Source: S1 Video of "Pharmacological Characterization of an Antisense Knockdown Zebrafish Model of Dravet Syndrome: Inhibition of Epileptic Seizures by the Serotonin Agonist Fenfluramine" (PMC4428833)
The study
Dravet syndrome is a childhood epilepsy mostly caused by mutations in the sodium-channel gene SCN1A. The authors inject one- to two-cell zebrafish embryos (AB strain) with 9 ng of a translation-blocking morpholino against scn1Lab, the zebrafish orthologue, giving partial knockdown. They examine the larvae's behaviour, brain activity and response to heat and drugs.

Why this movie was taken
It is part of the behavioural description of untreated larvae, filmed at higher resolution than the automated tracker allows. It shows one representative scn1Lab morphant at 5 days post fertilization, alone and free to move in a round glass well (inner diameter 7 mm, depth 2 mm) of embryo medium kept at 28°C. Companion movies show a 6-day morphant and control larvae. Single greyscale stereomicroscope view, with no fluorescent marker; no clock or scale bar is visible. Per the methods, filming lasted 20 s, with one frame every 200 ms (10 ms exposure).

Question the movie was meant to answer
How does a 5-day scn1Lab knockdown larva move and hold its body when left undisturbed in the well?

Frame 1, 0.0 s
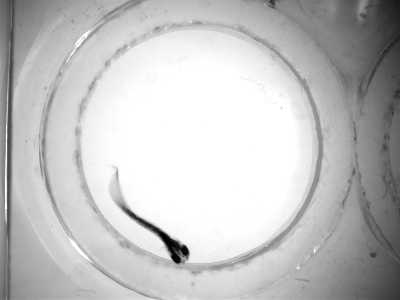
This larva is swimming at the moment filming starts: its trunk holds an S-shaped bend, and its tail has swept far enough within the 10 ms exposure to smear into a pale fan while the head stays sharp. That gradient fits a bending wave that grows toward the tail. At 5 days, larval zebrafish normally swim in short bouts separated by rest. Brainstem neurons start and steer each bout, and spinal circuits alternate left and right motor neuron firing, with commissural inhibition silencing one side while the segmental trunk muscle of the other contracts.

The knockdown targets scn1Lab, a voltage-gated sodium channel that helps neurons fire action potentials. In mammals, loss of SCN1A chiefly weakens fast-spiking inhibitory interneurons, leaving networks overexcitable; whether the same cells fail here cannot be seen. The movie asks how that partial loss shows up in undisturbed movement and posture.

Both dark, pigmented eyes are visible on either side of the head, so the larva appears roughly upright, with its snout at the well wall. The beat could belong to an ordinary bout, a turn or push against the wall, or a seizure-like episode. One frame cannot separate these, and at five frames per second individual tail beats will go unresolved, so bout duration, repetition and posture will be more informative.

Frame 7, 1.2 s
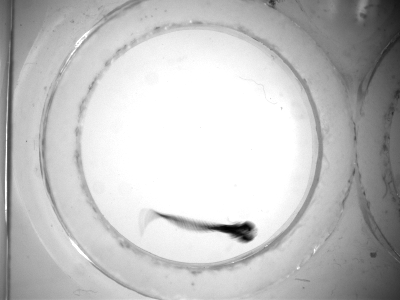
The larva ends its first bout, rests, then launches another, a stop-and-go pattern also typical of healthy larvae. By 0.2 s its tail has stopped, and it stays in place through 1.0 s with its snout at the wall. Motor drive to the trunk has therefore dropped, arguing against continuous convulsion here, though brain activity could be abnormal without movement.

At rest both eyes stay visible, so the larva is roughly upright. A bend behind the head deepens slightly, from about 15° to 20°; contact with the wall, uneven muscle tone or a fixed body curve could each contribute. No bulging swim bladder shows behind the head, where the companion 5-day control has a clear oval. It is probably uninflated, as reported for scn1Lab morphants (PMC6829503), which would deprive the larva of buoyancy and make its posture harder to hold.

Between 1.0 and 1.2 s the larva swings its head about 35° away from the wall and advances it about 1.6 mm. Head and tail both smear, so the whole body is beating, probably after asymmetric brainstem drive that steers the turn. Nothing visible triggers it, and one vigorous bout cannot distinguish spontaneous turning from an escape or seizure-like burst.

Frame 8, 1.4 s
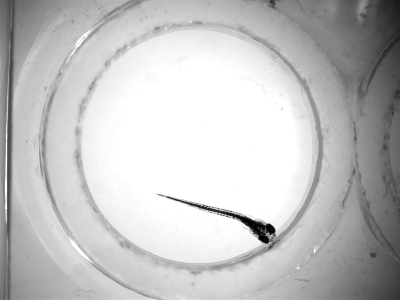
The larva's second bout is over, or nearly so, within 0.4 s of starting: its body is now sharp from head to tail tip, so the trunk muscles are no longer driving fast beats. The head has travelled only about another 0.7 mm before the snout meets the wall again. Spinal motor drive has probably shut off as it does at the end of a normal bout, although contact with the wall could have cut the glide short. A burst this brief, followed by apparent stillness, gives no sign of a sustained convulsion.

Both eyes and the paired rows of pigment cells flanking the trunk midline show that the larva is still roughly upright, so the vigorous start did not cost it its balance. The trunk and tail have straightened, but the head remains angled where it joins the trunk. That could be a leftover steering bend, uneven muscle tone or the wall deflecting the snout; a rest away from the wall would help separate these.

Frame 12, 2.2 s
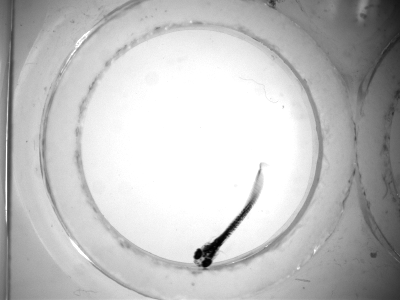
The larva really had stopped: it lies still against the wall from 1.4 to 2.0 s, then starts a third bout and by 2.2 s has turned roughly 100° and carried its head about 2 mm to another part of the wall. Its tail still smears while its head is sharper, so the trunk muscles are still driving a bending wave. Swinging the heading this far probably took a strong one-sided bend before the alternating beats, but that start fell between frames.

Three bouts in 2.2 s, separated by rests of roughly 0.6 to 0.8 s, are compatible with ordinary larval swimming. Large turns could be wall-prompted steering or exaggerated brainstem drive; without a control they cannot be told apart.

The angle behind the head persisted throughout the rest but has nearly gone now, with head and front trunk aligned. That weakens a rigid body curve as its cause, favouring held muscle tone or wall contact, although a swimming wave could briefly mask a fixed bend.

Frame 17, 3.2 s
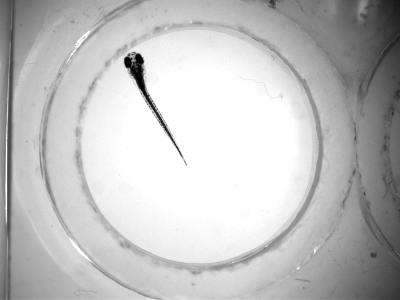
The larva now throws its most forceful turn yet: after resting against the wall from 2.4 to 2.8 s, it is folded into a deep C at 3.0 s, head and tail pointing nearly the same way. Trunk muscle along one whole side must have shortened together while the other gave way, so reciprocal inhibition across the cord probably still works at this moment. By 3.2 s it has crossed the well, its head travelling about 5 mm in 200 ms, an average of at least 25 mm/s, and its body is sharp and nearly straight.

The C-bend and dash resemble a larval escape, which hindbrain reticulospinal neurons, including the Mauthner cells, drive in healthy fish. No trigger is visible, so overexcitable escape circuits are possible, but an unseen stimulus or a large spontaneous turn would fit too. The quick recovery, upright with both eyes visible, argues against a prolonged convulsion.

The bend behind the head returned during the rest, again against the wall, so contact or held tone remains possible.

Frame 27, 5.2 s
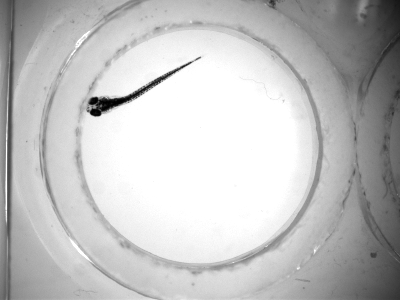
The larva varies the strength of its motor bouts: after a brief rest it gives a weak beat at 3.8 s, confined to the rear tail and barely moving the head. It then makes a vigorous turn at 4.6 s, curling its tail into a hook and swinging its body roughly 90° along the wall. The trunk muscles are quiet again by 4.8 s. Brainstem and spinal drive therefore seem graded and promptly shut off, with no sustained convulsion visible.

The bend behind the head eases from about 19° to 11° during the weak beat without disappearing, then deepens by a few degrees in both following rests, toward the same side although the snout meets the wall at different angles. This weakens wall deflection and favours a resting body curve or one-sided tone that swimming temporarily overcomes.

The trunk's pigment rows are evenly paired just after the dash but merge toward one side by 3.6 s, and again after 4.8 s, so the larva probably rolls slightly as it rests. My "upright" needs qualifying: faltering balance is possible, and a roll could make an up-down curve look sideways.

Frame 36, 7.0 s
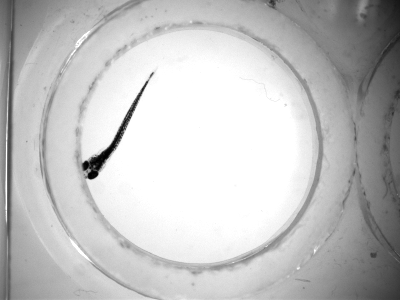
The larva makes two more brief bouts that steer it in opposite directions, so brainstem and spinal circuits can still drive a turn to either side. At 5.8 s its trunk and tail curl into an arc and swing it roughly 50°, almost on the spot. It then rests until at least 6.4 s. By 6.8 s head and tail are both smeared, and by 7.0 s it has turned back about 80° and slid some 2 mm along the wall, its body sharp again. Motor drive still ends promptly, with no sustained convulsion.

The bend behind the head returns after both turns, on the same side each time, which argues against leftover steering. At 6.0 to 6.4 s it persists while both eyes and paired pigment rows show the larva nearly upright. That weakens my suggestion that roll made an up-down curve look sideways; a lateral body curve or one-sided resting tone fits better. The pigment rows look less even again at 7.0 s, so its roll probably varies between bouts, a possible sign of unsteady balance.

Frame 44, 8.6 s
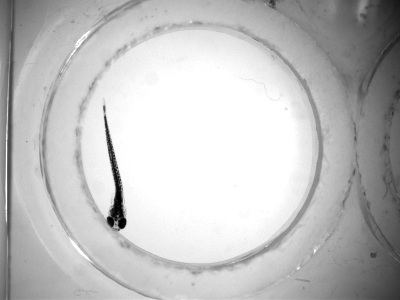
The larva rests, then makes another short bout that steers it along the wall. Its body holds the same pose from 7.0 to 8.2 s, with no twitch in the sampled frames, so drive to the swimming muscles stays low for more than 1 s. By 8.4 s head and tail are both smeared by whole-body beating. By 8.6 s the larva is sharp again, turned about 40° and carried about 1.7 mm, so drive has again probably fallen quickly, without a sustained convulsion.

The bend behind the head stays near 15° through the rest. The turn goes toward the opposite side, yet the bend remains, about 13°, which further supports a body curve or one-sided tone.

The eye nearer the wall looks smaller both before and after the bout, so eye size here may reflect contact with the wall as much as roll. The pigment rows on the trunk remain uneven too, only slightly less so at 8.6 s. The larva therefore probably stays a little rolled, and this bout gives no clear sign of righting.

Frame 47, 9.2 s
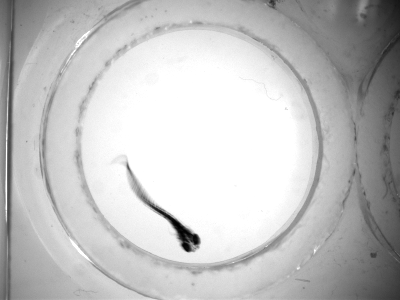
The larva rests for roughly half a second, then starts another bout that is still running at 9.2 s. Its tail stays in place from 8.6 to 9.0 s, so swimming drive is low. By 9.2 s it has turned about 40° away from the wall at its snout and carried its head roughly 2.3 mm. The smear widens from a fairly clear head to a fan at the tail, again fitting a wave of alternating left and right muscle contraction that grows rearward. This resembles routine swimming more than the C-bend dash.

During the rest, the bend behind the head deepens from about 13° to 18° toward its usual side. The trunk's pigment rows shift at the same time, so the larva is probably rolling further as it rests. Returning one-sided tone, elastic recoil or an up-down curve turning into view could each deepen the bend. The current bend cannot separate these, because the swimming wave overlaps it.

Both eyes remain visible as the bout starts, so the larva has not toppled onto its side.

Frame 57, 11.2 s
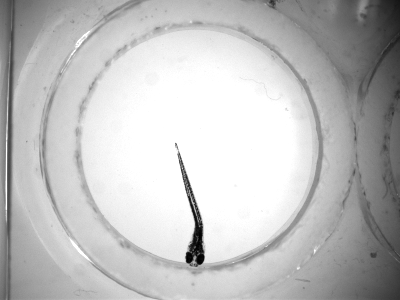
The larva finishes its bout against the wall by 9.4 s, when it is sharp to the tail tip, then gives a weak beat confined to the rear tail at 9.6 s. The head hardly moves, so this resembles the tail-only beat at 3.8 s: a small separate packet of spinal drive. From 9.8 to 10.6 s the larva holds one pose, so swimming drive is low. At 10.8 s the tail beats again, and by 11.0 s the trunk has swung about 30° about the snout with almost no head advance, probably because the wall blocks forward thrust.

The bend behind the head is about 20° in the first rest and a little more in the second, toward the same side. It persists during the weak beat, so swimming does not always mask it; strong drive to the front trunk probably has to be present. A body curve or one-sided tone both remain possible.

Between 11.0 and 11.2 s, with no visible beat, the trunk widens slightly and its pigment separates into two stripes. The larva is therefore probably tipping onto one side, even though both eyes remain visible. No prolonged convulsion appears.

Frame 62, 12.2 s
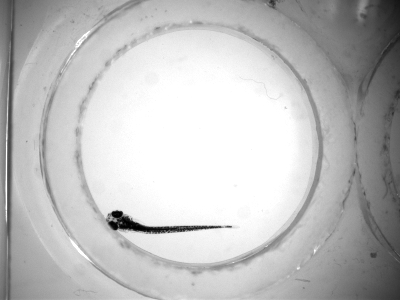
The larva rests, then makes a fast turning bout that fits entirely between two samples. From 11.4 to 12.0 s it holds one pose with its snout at the wall, so swimming drive is low for at least 0.6 s. By 12.2 s it has turned about 100° toward its usual bend side and carried its head roughly 2.7 mm to another part of the wall, averaging at least 13 mm/s, and its head and trunk are already sharp. Trunk muscle on one side probably contracted strongly first, but the missing start cannot separate a routine turn from an escape-like one. Drive again ends promptly.

Through the rest the trunk shows two dark stripes with a clear gap that widens, and it looks slightly broader. These are probably the dorsal and ventral pigment stripes, seen because the larva has rolled partly onto its side without beating. After the turn the gap closes and the trunk narrows, so the bout has probably brought it nearer level; the uneven eyes then are less informative, because one is against the wall.

The bend behind the head is about 24° while the trunk is rolled and stays near 23° after the turn, in keeping with a body curve or one-sided tone as well as roll.

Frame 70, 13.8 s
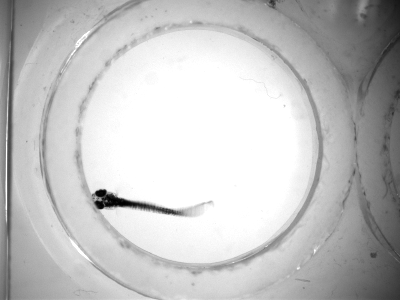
The larva makes a small bout along the wall, rests, then starts another. After lying still to 12.4 s, it curls its rear tail into an arc at 12.6 s; by 12.8 s its head has advanced about 0.7 mm, its trunk has rotated by roughly 15°, and its body is already sharp. It then holds that pose until 13.6 s, so swimming drive is low for about 0.8 s. By 13.8 s the smear widens from a sharp head to a tail fan, and the head has swung about 20° without advancing. Motor neurons are therefore driving a rear-growing wave, but the wall probably blocks forward thrust.

The bend behind the head keeps its usual side through both rests, then falls from about 19° to 8° as the trunk beats. A completely rigid curve fits poorly; a flexible curve or one-sided resting tone remains possible.

The eye against the wall looks smaller throughout the second rest, so wall contact or a tilt against the wall could explain it. At 13.8 s the trunk is smeared, and whether the larva has righted itself during this beat cannot be judged.

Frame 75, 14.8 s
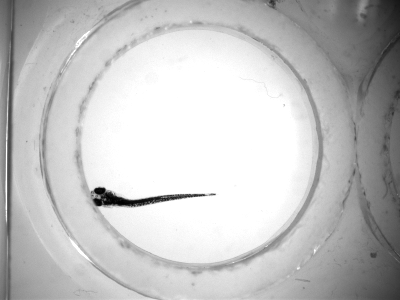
The larva ends its bout within 0.4 s of starting, then slowly tips to one side as it rests. By 14.0 s its whole body is sharp, so swimming drive has fallen promptly again, and its snout stays at the wall through 14.8 s with no visible beat.

At 14.0 s the pigment rows lie evenly along both sides of the trunk, showing that it finished nearly level. They become uneven by 14.2 s and more so by 14.4 s, so the trunk has probably rolled once beating stopped. An uninflated swim bladder, weak postural tone or contact with the wall could contribute.

The bend behind the head deepens with this roll, from about 12° to 21°. I discounted roll too strongly at 7.0 s: an up-down curve turning into view probably adds to the sideways bend. A righting reflex is another candidate. Tilted larvae normally bend slightly near the swim bladder, toward the upper ear, using vestibular, brainstem and slow trunk-muscle activity; when the bladder is deflated the bend fails to right them and is held as long as they stay tilted (PMC10006170). One-sided tone of this kind would not require faulty motor circuits, but the movie records no muscle or vestibular activity.

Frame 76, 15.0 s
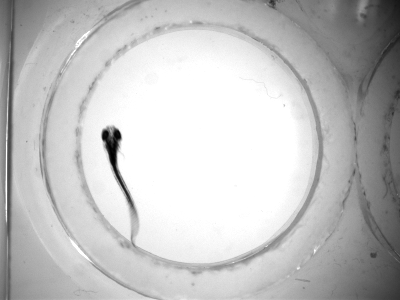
The larva breaks its rest with a steering bout that lifts it off the wall, and it is still swimming at 15.0 s. Within 200 ms it turns about 70° toward the side of its usual bend and carries its head nearly 2 mm, averaging at least 9 mm/s. The rear tail smears into a fan while the head is only slightly blurred, so spinal circuits are probably driving alternating beats after a stronger one-sided turn that fell between samples. No trigger is visible, and this pattern is compatible with ordinary swimming.

The eyes, uneven during the rest, are now nearly symmetrical with the snout clear of the wall. Leaving the wall could itself explain this, by releasing a tilt or simply uncovering the eye that lay against it, so it is weak evidence for active vestibular righting. A thin edge behind the head is probably an extended pectoral fin, which could help steer or balance.

The bend behind the head eases to about 11° but stays on its usual side, as in other active beats. The swimming wave overlaps it, so this frame cannot separate a body curve from held tone.

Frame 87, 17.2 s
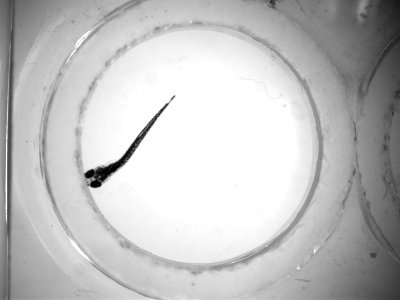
The larva stops its bout by 15.2 s and holds still until 15.8 s with head and tail clear of the side wall, the test I wanted at 1.4 s. The bend behind the head stays near 20° toward its usual side, so wall contact is not needed to hold it. Both eyes look nearly even, but the trunk's pigment separates into two stripes during this rest, so the trunk is probably rolling and roll may still add to the bend.

At 16.0 s head and tail smear together as the next bout begins. By 16.2 s the head has swung about 35° into the wall and the body is sharp. In the rest that follows the trunk rows are nearly even, yet the bend deepens from about 12° to 17°. Roll alone therefore cannot explain it: a flexible body curve or one-sided resting tone must contribute, and the movie cannot tell whether muscle, skeleton or neural drive sets it.

By 17.2 s a further turn of about 80° has carried the head nearly 2 mm. Both turns go against the bend, yet it returns on the same side. Steering to either side is therefore preserved, and drive again ends promptly, without a sustained convulsion.

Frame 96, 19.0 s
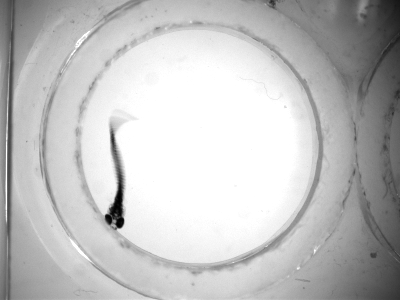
The larva makes a weak beat, pauses, then launches a stronger steering bout, so motor drive still comes in graded, separate packets. It rests from 17.2 to 17.8 s; at 18.0 s its trunk bends into an S and the rear tail smears, yet by 18.2 s it is sharp and the head has slid only about 0.4 mm along the wall. By 19.0 s it has turned about 45-50° against its usual bend and carried its head about 1 mm, with the rear tail still sweeping a fan. No sustained convulsion appears.

From 17.2 to 17.8 s the trunk's pigment separates into two stripes and the trunk looks slightly broader, as dorsal and ventral stripes would in a larva rolling partly onto its side. The bend behind the head deepens with it, from about 23° to 29°. After the weak beat the stripes close up and the bend is back to about 18°, so even a small bout probably brings the trunk nearer level.

Both the stripes and the bend begin to return in the next rest. This fits an up-down curve turning into view as the larva rolls, a tilt-driven body bend, or returning one-sided tone. Eye symmetry is a poor guide to this roll, because the head can look even while the trunk is tilted and the eye at the wall often looks smaller.

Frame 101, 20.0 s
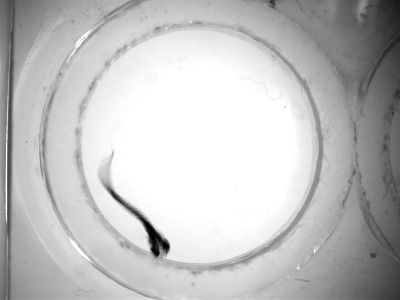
The larva ends its bout by 19.2 s, rests, then begins another that is still running when filming stops. It holds one pose until 19.8 s, so swimming drive stays low for about 0.6 s. By 20.0 s its body has turned about 25-30° against the usual bend and its head has moved about 1 mm along the wall. The blurred head and tail fan fit a strong alternating wave of muscle contraction.

During the rest the trunk's pigment rows shift moderately, so the larva probably rolls a little again without beating, though less than at 17.8 s. The bend stays near 17-19° toward its usual side.

Over 20 s, this larva makes roughly one bout per second, with graded strength, steering both ways and no sustained convulsion. Its trunk is near level after several bouts and tends to roll in the rests, so roll is not its constant state. The bend outlasts the level moments but is deepest when the trunk is most rolled, which favours a flexible curve or one-sided tone with roll adding to it. An uninflated swim bladder could underlie the unsteady balance, so linking bend and roll to scn1Lab loss requires controls matched for the bladder; seizure activity without movement remains untested.

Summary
In healthy larvae, brainstem neurons start and steer brief swim bouts. Spinal circuits then alternate left and right trunk muscle contraction, sending a bending wave toward the tail. This scn1Lab morphant uses the same stop-and-go mode. Tail fans behind a sharper head mark active waves at 0.0, 9.2 and 20.0 s, while sharp, stationary poses mark low swimming drive, as at 7.0-8.2 s.

The larva makes roughly one bout per second, mostly along the wall. Bouts range from weak rear-tail beats at 3.8 and 9.6 s to a deep C-bend at 3.0 s, followed by a dash of about 5 mm by 3.2 s. It turns both ways and usually stops within a few hundred milliseconds, so drive is graded and shuts off promptly.

Between bouts its front trunk returns to a bend on the same side, typically 15-20°, even clear of the wall at 15.2-15.8 s. Its trunk is near level after several bouts, as at 3.2 and 14.0 s, and tends to roll as it rests; the pigment separates into two stripes at 11.2-12.0 and 17.4-17.8 s. No inflated swim bladder is visible.

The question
The movie largely answers it for this larva. Left undisturbed, it swims in short, frequent, steered bouts and rests mostly with its snout near the wall. It holds a bend behind the head, about 12-17° when the trunk is nearly level (16.2-16.8 s) and up to 29° when it is rolled (17.8 s). No sustained convulsion is visible.

The companion movies limit what is special. The 5- and 6-day controls with inflated bladders make about 14 and 25 movements in 20 s, so roughly 20 here is not clearly abnormal. Those controls hold straight bodies and make no head step above about 2 mm between frames, so the bend and the 5 mm dash stand out. However, a 6-day control with a non-inflated bladder also holds a bend, to the other side, with a rolled trunk, whereas the 5-day one is straight. The 6-day morphant bends more, about 35°.

Five frames per second cannot resolve beat frequency, fine twitches or most bout starts. One larva per group cannot show that scn1Lab loss causes these features, and movement alone cannot exclude the epileptiform brain activity reported in other scn1Lab morphants (PMC6829503).

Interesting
1. The resting bend keeps its side, weakens during strong beating (13.8 s) and is deepest when the trunk is rolled. It may be a held righting reflex: tilted larvae bend near the swim bladder toward the upper ear, and with a deflated bladder they keep bending without recovering (PMC10006170). A flexible body curve, or an up-down curve turned into view, could also explain it. I am confident of the bend, not its cause. Filming from front and top before and after neuromuscular block, in morphants and bladder-matched controls, would separate these.

2. Roll tends to build at rest and shrink after many bouts, even a weak one (17.8 to 18.2 s), suggesting poor passive balance with some righting during swimming. The absent swim bladder, also reported in scn1Lab morphants (PMC6829503), is the simplest cause. Confidence is moderate, because roll is read from trunk stripes. Inflating bladders, or comparing many non-inflated controls, would test whether scn1Lab loss adds anything.

3. The C-bend and dash at 3.0-3.2 s resemble an escape without a visible trigger, possibly reflecting overexcitable escape circuits. Confidence is low, from one event. High-speed filming of many vibration-isolated larvae, with Mauthner-cell calcium imaging in restrained siblings, would test it.

